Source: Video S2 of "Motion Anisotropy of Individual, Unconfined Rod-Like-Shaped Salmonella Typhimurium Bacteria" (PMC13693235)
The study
The authors film GFP-labelled Salmonella enterica serovar Typhimurium, a rod-shaped bacterium with flagella, freely suspended in liquid. They track single cells and split each cell's displacement into parts parallel and perpendicular to its long axis.

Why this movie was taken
It is one of the representative videos of individual bacteria. Widefield fluorescence, one greyscale panel; bright signal is GFP made throughout the cell body, and flagella are not labelled. Mid-exponential cells in PBS at room temperature, about 30 µm above the interface; probably wild type, but the caption does not name the strain. The focal plane is fixed, so the image is a 2D projection of 3D motion, and apparent length, shape and brightness can change with tilt or focus. Immobilised cells measure about 3 by 0.8 µm. Probably 43 frames per second (about 23 ms per frame); 37 frames would span about 0.9 s. No clock is printed. Scale bar 4 µm; the field is about 6.5 µm wide.

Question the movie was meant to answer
How do the position and the long-axis orientation of a single unconfined bacterium change over time, and how do they relate to each other?

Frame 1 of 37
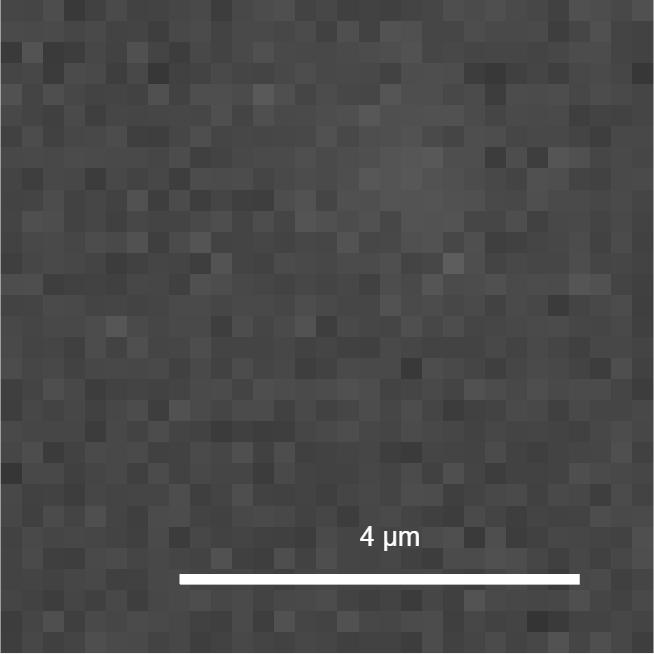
Salmonella Typhimurium is a rod about 3 by 0.8 µm that, in wild type, swims by turning several helical flagella spread over its surface. Each is driven by a rotary motor powered by ion flow across the inner membrane. In other work on peritrichous bacteria, counterclockwise rotation gathers the filaments into a bundle that pushes the cell roughly along its long axis, while the body counter-rotates and often wobbles; clockwise switching loosens the bundle and lets the cell tumble. At this size viscosity dominates and coasting is negligible, so motion reflects thrust, drag and Brownian kicks at each instant. A rod also meets less drag lengthwise than sideways, and so even passive diffusion favours its long axis. Splitting displacement along and across the body tests how tightly travel follows orientation when no surface guides the cell.

At this moment no bacterium can be resolved: GFP, which would fill the cytoplasm, gives no rod-shaped signal above the noise. A very faint, broad brightening in the upper half, right of centre, could be a cell well above or below the focal plane, but this is tentative. Position, heading and swimming state therefore cannot yet be read, and the unlabelled flagella will have to be inferred from body motion.

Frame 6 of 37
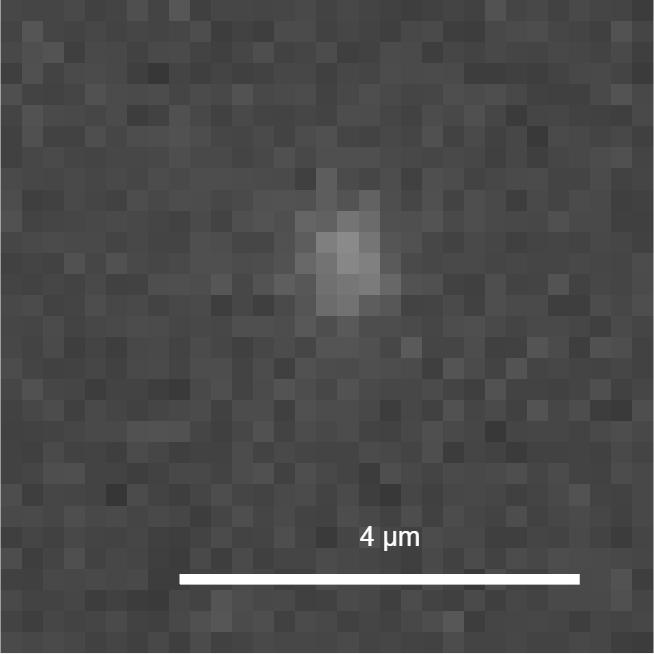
A single Salmonella cell has come closer to the focal plane: its GFP-filled body becomes detectable by frame 2, stays faint through frame 5, and about doubles in signal now. GFP content cannot change this much in about 0.1 s, so depth or tilt must be changing. The visible patch is only about 1.2 by 0.8 µm, much shorter than a 3 µm cell, so the rod is probably pointing steeply through the plane, with only part of it in focus. Its long axis is therefore not yet reliable.

The faint brightening noted in frame 1 was probably this cell. From frame 2 on, its centre shifts only about 0.4 µm in roughly 90 ms, a distance Brownian motion alone could produce and well short of the 2 µm or so expected from a fast in-plane run. Swimming mostly along the optical axis would also look this slow. The sudden gain could come from the whole cell nearing focus or from one end swinging into it, and one step cannot separate wobble, tumbling and passive rotation.

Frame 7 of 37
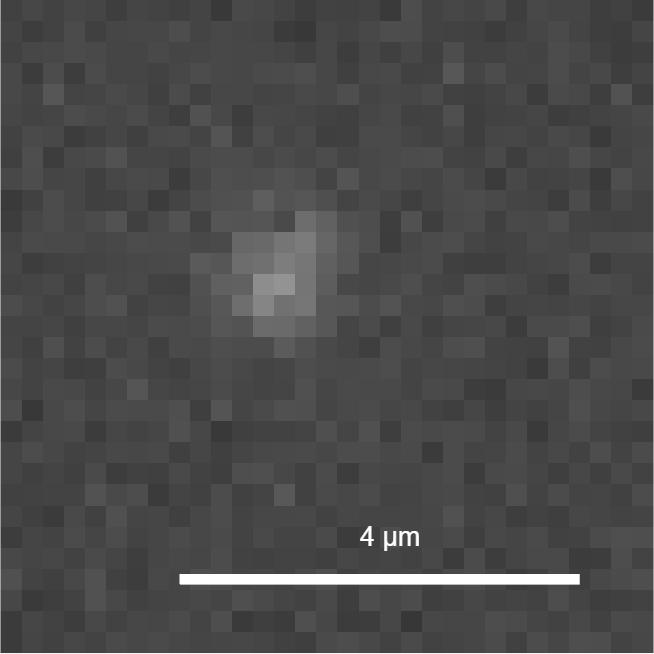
The Salmonella cell is probably being driven by its flagella now. Its visible body moves about 0.7 µm sideways in one frame, farther than its net shift over the previous four intervals. At the probable 23 ms per frame that is roughly 30 µm/s, within known swimming speeds. Diffusion should move a free rod this size only about 0.15 µm in that time, so the Brownian explanation allowed for the earlier drift fits this step poorly.

One step does not establish a run. A wobble or tumble could swing a steep rod and carry its in-focus part sideways, and a tilted cell rising or sinking would do the same. The patch is slightly broader and brighter but still only about 1.3 µm long, so much of the cell probably remains out of focus. The step cannot yet be split into parts along and across the body. Continued travel would favour swimming, while a return would favour wobble.

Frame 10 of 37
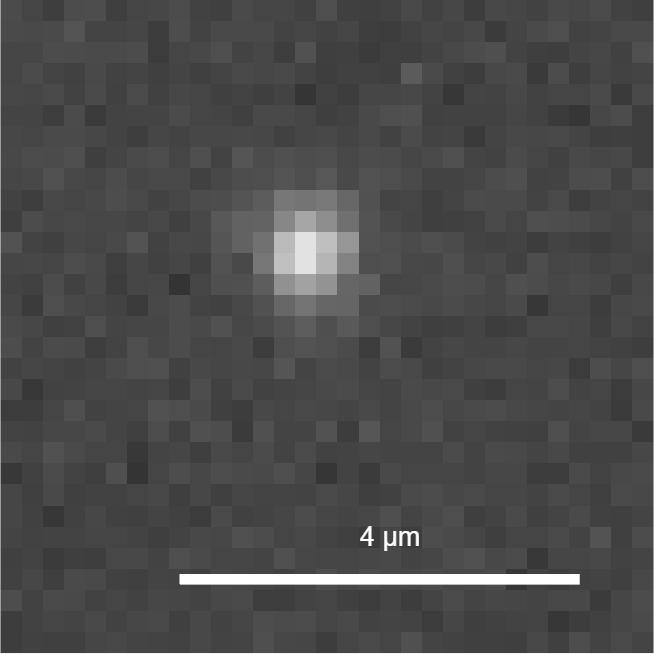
The Salmonella cell is probably turning in depth while coming into focus, more than travelling. Its GFP-filled body spreads into a dim patch about 1.7 µm long in frame 8, then gathers at frame 9 into a compact spot about 1 µm across with more than twice the peak signal, and brightens a little more by frame 10. A rod turning toward end-on would do this, because it stacks its GFP into a smaller area. The total signal also rises by about half, so the cell has come closer to focus as well.

If the length change is a real tilt, it means 20° or more in one interval, and perhaps 40°, against less than 10° for passive rotation. Flagellar torque causing wobble or a tumble is therefore plausible, but blur or defocus could exaggerate the stretch in frame 8.

About half of the fast step at frame 7 is undone over the next two intervals, and the cell then moves about 0.4 µm in a new direction. Net displacement is only about 0.4 µm over three intervals, near 5 µm/s. That weakens the case for a sustained in-plane run, so the earlier 30 µm/s should not be taken as its swimming speed. Swimming along the optical axis remains possible.

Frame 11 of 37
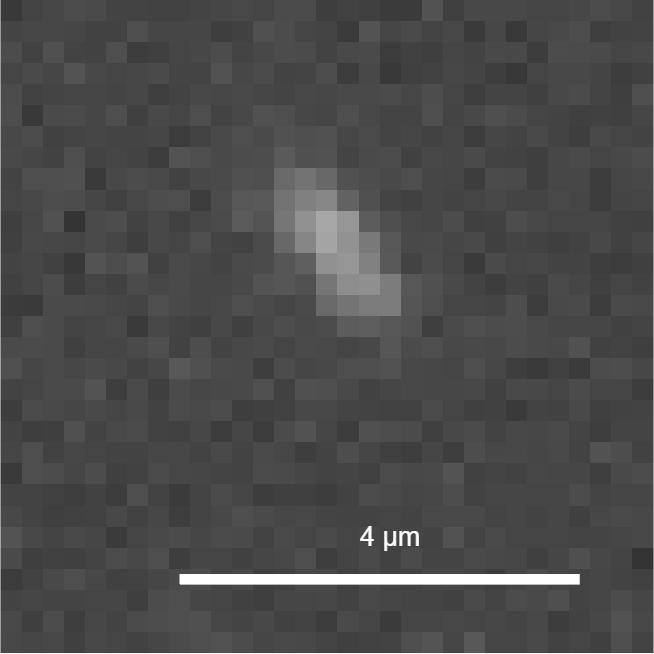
The Salmonella cell has swung from nearly end-on toward the image plane, and its long axis can now be read. The compact spot of frame 10 becomes a narrow rod about 1.9 by 0.8 µm. Its peak signal falls by over a third while its total signal hardly changes, so the same GFP is being spread along the body. Defocus alone would widen the cell in all directions, so this supports the earlier tilt reading.

For a 3 µm cell, the change means roughly 25–45° of turning in one interval, and more if the cell is shorter. Brownian rotation should usually give less than 10°. Flagellar torque, as wobble or a tumble, is therefore probable, although blur during the exposure could add some length. If the cell really is 3 µm long, it remains tilted.

Its centre moves only about 0.3 µm, more across the visible axis than along it. The cell is reorienting without clear thrust along its body in the plane, but so small a shift could be partly diffusion or uneven focus.

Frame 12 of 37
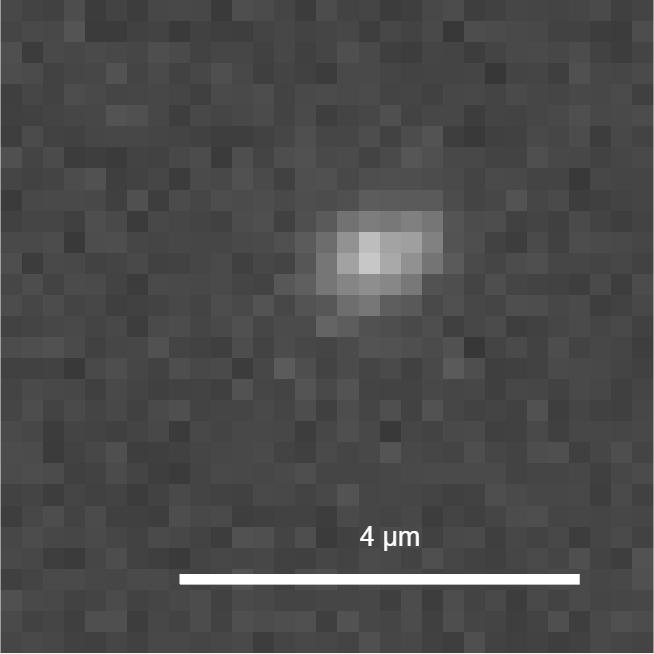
The Salmonella cell is tipping back toward end-on, so it is probably rocking about a steep axis rather than settling into the image plane. The 1.9 µm rod of frame 11 becomes a compact, brighter patch about 1.2 by 1 µm, as GFP along the body stacks up in depth. What elongation remains leans almost the opposite way, but near end-on a modest 3D turn can flip the projected axis, so this is not a true 90° rotation. The tilt change alone is about 15–25° for a 3 µm cell, and 30–45° with the new lean.

Repeated stretching and compaction since frame 8 favours flagellar wobble, which in peritrichous bacteria arises because the bundle pushes the body off axis (PMC6126814). Their bodies counter-rotate at roughly 10–30 Hz in other work, so this frame rate may catch only a few views per turn; a tumble remains possible.

The signal's centre shifts about 0.4 µm, split almost evenly along and across the previous axis. That exceeds typical diffusion, yet swinging a different part of the rod into focus could produce some of it.

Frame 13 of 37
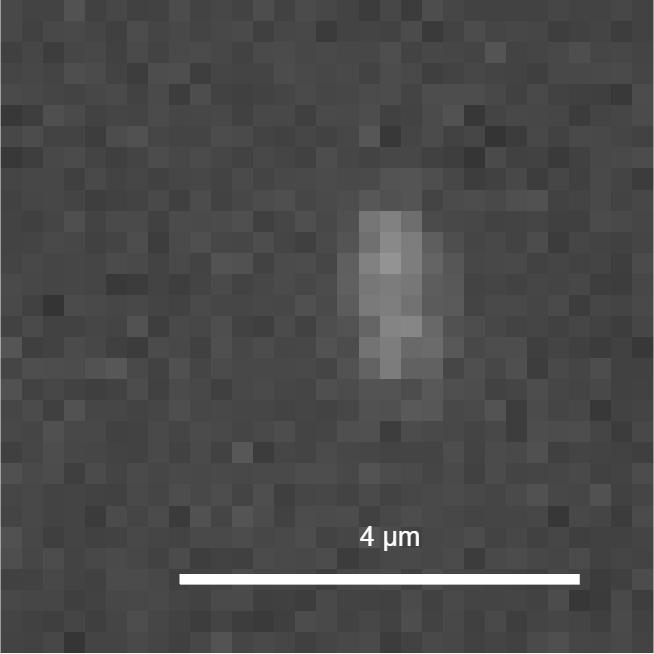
The Salmonella cell is swinging away from end-on again, which strengthens the case for flagellar wobble. Its body lengthens from about 1.2 µm to a narrow rod of about 1.8 µm, and the peak signal drops by about 40% as its GFP spreads along the visible axis. For a 3 µm cell this takes at least 15–20° of extra tilt, and with the accompanying 70° turn of the projected axis the change in 3D is probably 35–45°. That is far more than passive rotation usually gives in one interval.

The body has now been compact, long, compact and long over frames 10–13. A repeat every two frames, near 20 Hz, would fit known body counter-rotation rates, but this is the fastest rhythm the frame rate can resolve, so the true rate could differ. Repeated tumbling reorientations remain possible.

The centre shifts about 0.4 µm, mostly along the new axis but across the old one, and one end stays nearly in place while the other extends. The shift therefore looks more like a pivot than thrust along the body; it is not good evidence of a run.

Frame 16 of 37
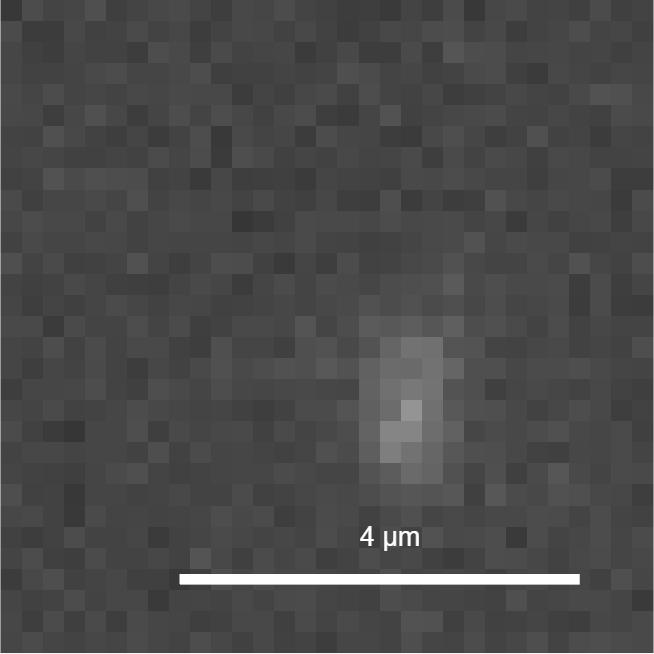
The Salmonella cell is probably swimming while its body precesses about a line tilted out of the image plane. Its projected long axis sweeps roughly 45–75° per interval in one apparent sense, through diagonal in frame 14 and nearly crosswise in frame 15, to come back close to its frame 13 alignment: about a half turn in 70 ms. With the tilt implied by its visible length, each step is about 35–45° in 3D, well beyond passive rotation. Ordered turning favours body wobble driven by counter-rotation against a flagellar bundle, though a tumble remains possible. Precession would be near 7 Hz, unless faster turning is undersampled.

The cell stays long in frame 14, so the two-frame, 20 Hz rhythm suggested earlier does not hold.

Its centre advances about 1.2 µm, near 17 µm/s, more than diffusion should give, and its heading has bent by about a quarter turn since frame 12. The steps into frames 14 and 16 lie along the axis just reached but largely across the one before. With the body turning this far between views, no single step shows whether thrust follows the long axis; the curved path shows only that the cell is not being carried in a straight line.

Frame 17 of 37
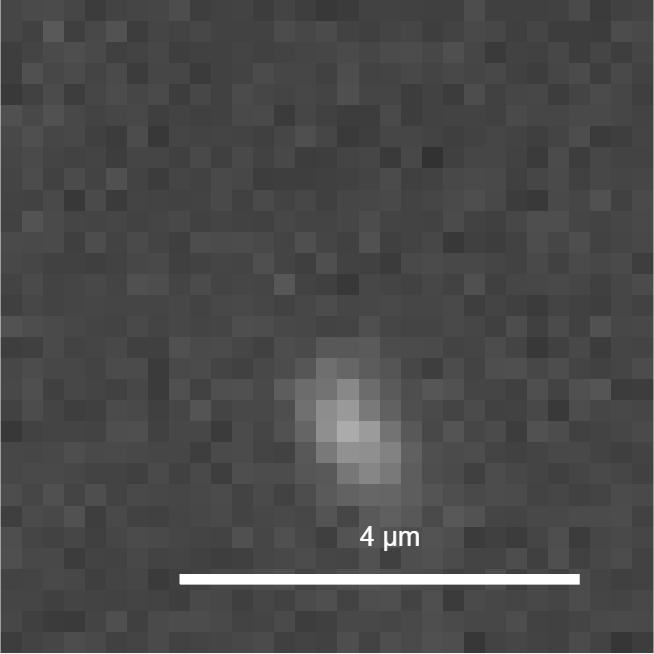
The Salmonella cell is still turning and now moving strongly sideways, so travel in this step is largely uncoupled from its visible long axis. Its centre shifts about 0.6 µm in one interval, roughly 27 µm/s, mostly across the body by the frame 16 axis and almost wholly across it by the frame 17 axis. Diffusion should give only about 0.1 µm in that direction, where a rod meets more drag. The upper end swings about 1 µm and the lower only about 0.2 µm, both the same way, which suggests translation plus a pivot.

The projected axis turns another 30–40° in the same apparent sense, probably about 25° in 3D. This is slower than the recent sweep, so the 7 Hz precession estimate is loose. The path keeps bending to the same side as before. A cell wobbling around a helical swimming path could look like this, as could a tumble.

GFP brightens by about half while the body shortens only slightly, so the cell has probably moved closer to focus rather than tipped further end-on.

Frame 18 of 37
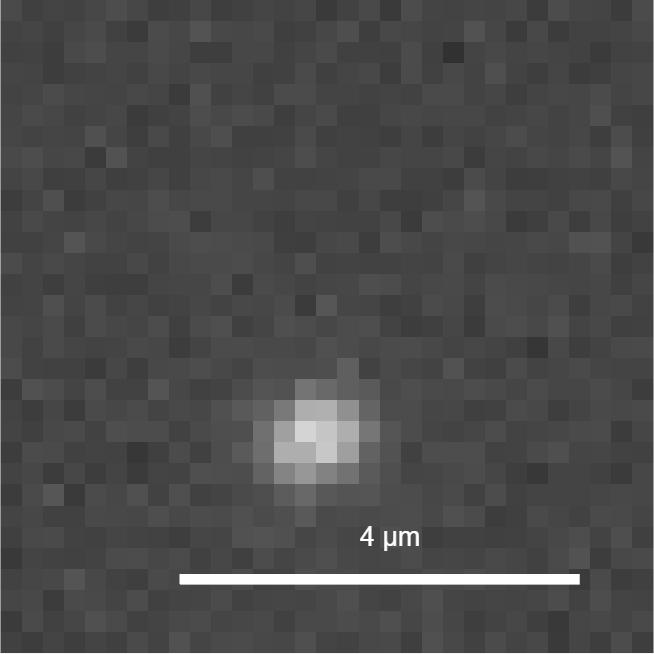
The Salmonella cell is tipping back toward end-on while still drifting sideways, which fits a wobbling body better than a run along its visible axis. The 1.5 µm rod becomes a compact patch about 1 µm across, and its peak signal rises by roughly half as GFP stacks up in depth. Some approach to focus probably adds to this, since the total signal is also somewhat higher.

For a 3 µm cell the shortening alone needs 10° or more of tilt, and closer to 25° or more once blur is allowed for. A faint leftover lean runs opposite to frame 17; if the rod swung through the vertical, the turn is larger still. Flagellar torque explains this better than passive rotation.

Its centre shifts about 0.4 µm, near 16 µm/s, mostly across the frame 17 axis and more than diffusion usually gives. It continues the same smooth bend of the path. Ends are hard to place on so compact a cell, so pivoting may contribute, and a tumble remains possible.

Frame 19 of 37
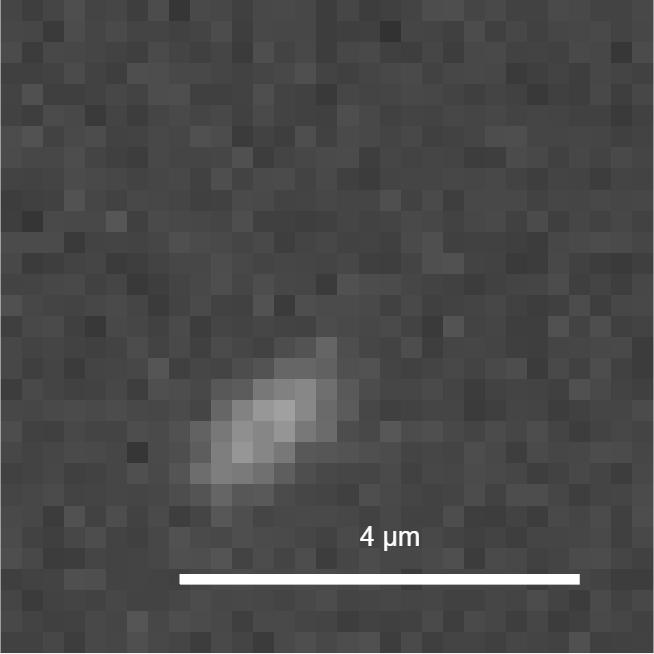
The Salmonella cell is swinging out of its near end-on pose again, continuing the rocking rather than settling into a run along its body. The compact 1 µm patch opens into a narrow rod about 1.8 by 0.8 µm, and the peak signal above background falls by over a third as GFP spreads along the visible axis. For a 3 µm cell this means roughly 25–45° of turning, more than passive rotation usually gives in one interval.

The new axis follows the faint lean of frame 18, opposite to frame 17. That supports the reading that the rod swung through the vertical and kept going, as a flagella-driven wobble would do, though a tumble is not excluded.

Its centre shifts about 0.5 µm, near 21 µm/s, about 0.4 µm across the new axis and 0.3 µm along it. Both ends move by a similar half micrometre or so, so most of the shift is probably translation rather than pivoting. The heading keeps bending to the same side. Travel still does not follow the projected orientation.

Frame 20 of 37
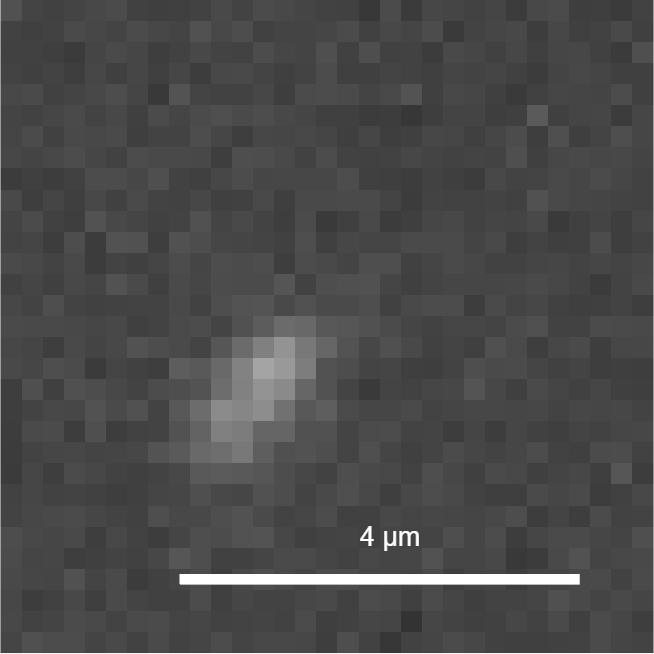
The Salmonella cell is being carried partly sideways with little reorientation, so this step is better evidence of translation than the recent swings. Its GFP-filled body keeps nearly the same length, about 1.8 µm, and similar brightness, so tilt and focus have probably changed little. The projected axis turns only about 10°, or less in 3D, which passive rotation could supply. The rocking has slowed for one interval, as a wobble might near the end of its swing or between sampled phases.

The centre shifts about 0.4 µm, near 17 µm/s, and both ends move toward the upper side, the upper one somewhat more. About 0.3 µm of this is across the body, roughly three times what diffusion should give, and about 0.2 µm is along it. Thrust purely along a tilted rod would still project along its visible axis, so tilt alone cannot explain the sideways part. The heading has swung about two-thirds of a turn to the same side since frame 12. An off-axis flagellar bundle driving a helical path could do this; a steady current could not bend the path so far, although local flow cannot be excluded with one cell in view.

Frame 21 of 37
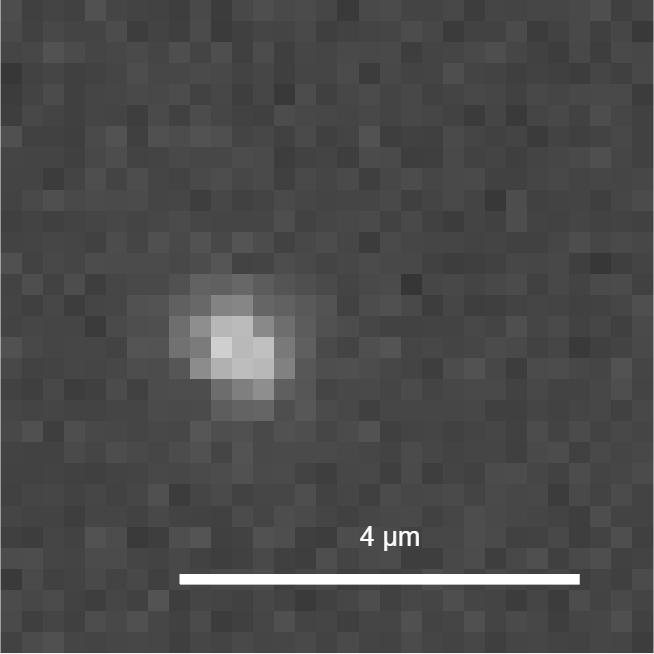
The Salmonella cell is swinging back toward end-on, so frame 20's pause in rocking lasted only one interval. Its body shortens from about 1.8 µm to a compact patch of about 1.2 by 0.9 µm, and the peak GFP signal above background rises by roughly half as the cell stacks up in depth, perhaps with some approach to focus. For a 3 µm cell the shortening needs 15° or more of tilt, and perhaps 35°. The slight remaining lean runs opposite to frame 20; if the rod crossed near vertical, the turn is 30–45°, which favours flagellar torque, as wobble or a tumble, over passive rotation.

Its centre shifts about 0.5 µm, near 20 µm/s, continuing toward the same upper side as in frame 20. Travel is more across than along the frame 20 axis. It lies close to the new lean, but that axis is too poorly defined to show thrust along the body.

The track now reads as one curve. Since frame 10 the cell's centre has followed about three-quarters of a circle roughly 1 µm in radius, at a steady pace, as a cell swimming a helix seen nearly along its axis would.

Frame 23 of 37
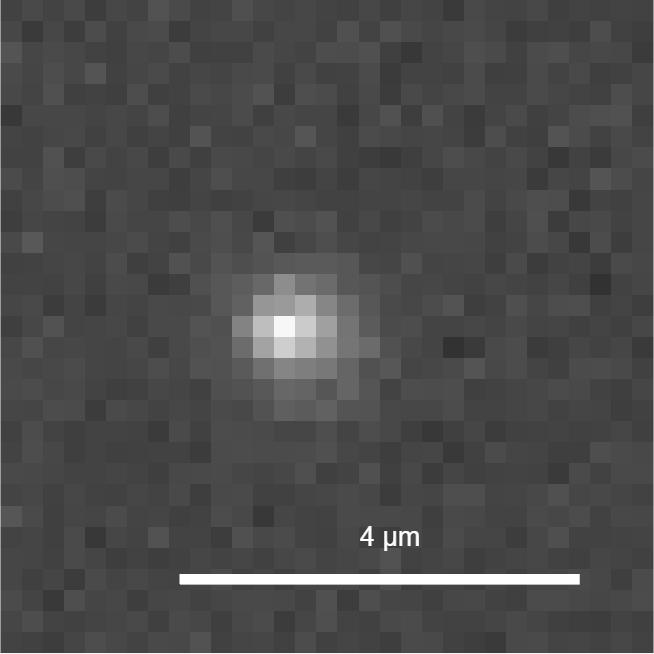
The Salmonella cell swings out of its near end-on pose and back within about 46 ms, so it is still rocking rather than running along its visible axis. In frame 22 its body opens into a rod about 1.9 µm long and peak GFP signal above background falls by over a quarter. By frame 23 it is a compact spot about 1 µm across and the peak rises by roughly half. Each swing needs 20° of tilt or more, and perhaps 30–40°, which favours flagellar torque. The dim one-sided skirt in frame 23 is probably the rod's far end, out of focus, though a closer in-focus end would also raise the peak.

Frame 22's axis follows frame 21's faint lean, supporting a swing through vertical. End-on poses now recur after three frames, then two, so no clean wobble rate emerges, and tumbling remains possible.

The centre moves about 0.25 µm, mainly along the frame 22 axis, then 0.4 µm, mainly across it. The heading has now swung through a full turn since frame 12, so the cell has closed one loop and is starting back across it. Travel still does not follow orientation consistently, as expected if the path curves more slowly than the body rocks.

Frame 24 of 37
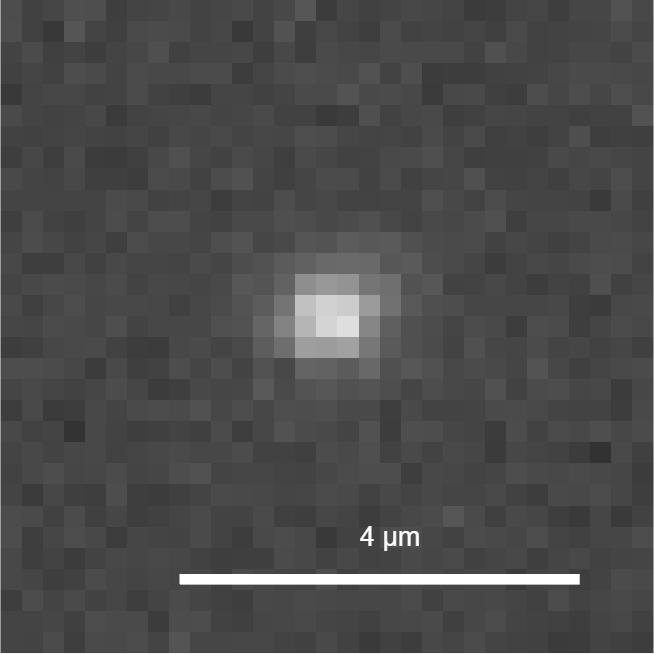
The Salmonella cell stays close to end-on for a second frame, so its rocking has slowed or was sampled at two similar poses. Its GFP-filled body remains about 1 µm across with an unchanged peak signal, so neither tilt nor depth has clearly changed. The one-sided dim skirt of frame 23 is now more even, as if the out-of-focus far end has swung beneath the near end. Such a small pivot could be passive rotation, so the pose alone adds no evidence for flagellar torque.

The centre moves about 0.4 µm, near 18 µm/s and more than twice what diffusion should give, in nearly the same direction as the step before. It shifts partly toward the side where the skirt lay, so pivoting probably contributes. Two steps in line with little change of shape fit translation better than rocking. With the rod this upright, any in-plane translation is largely across the body. Thrust along the axis would run in depth, and a slide of a few tenths of a micrometre could go unnoticed in a 3 µm cell, so a run along its length cannot be excluded.

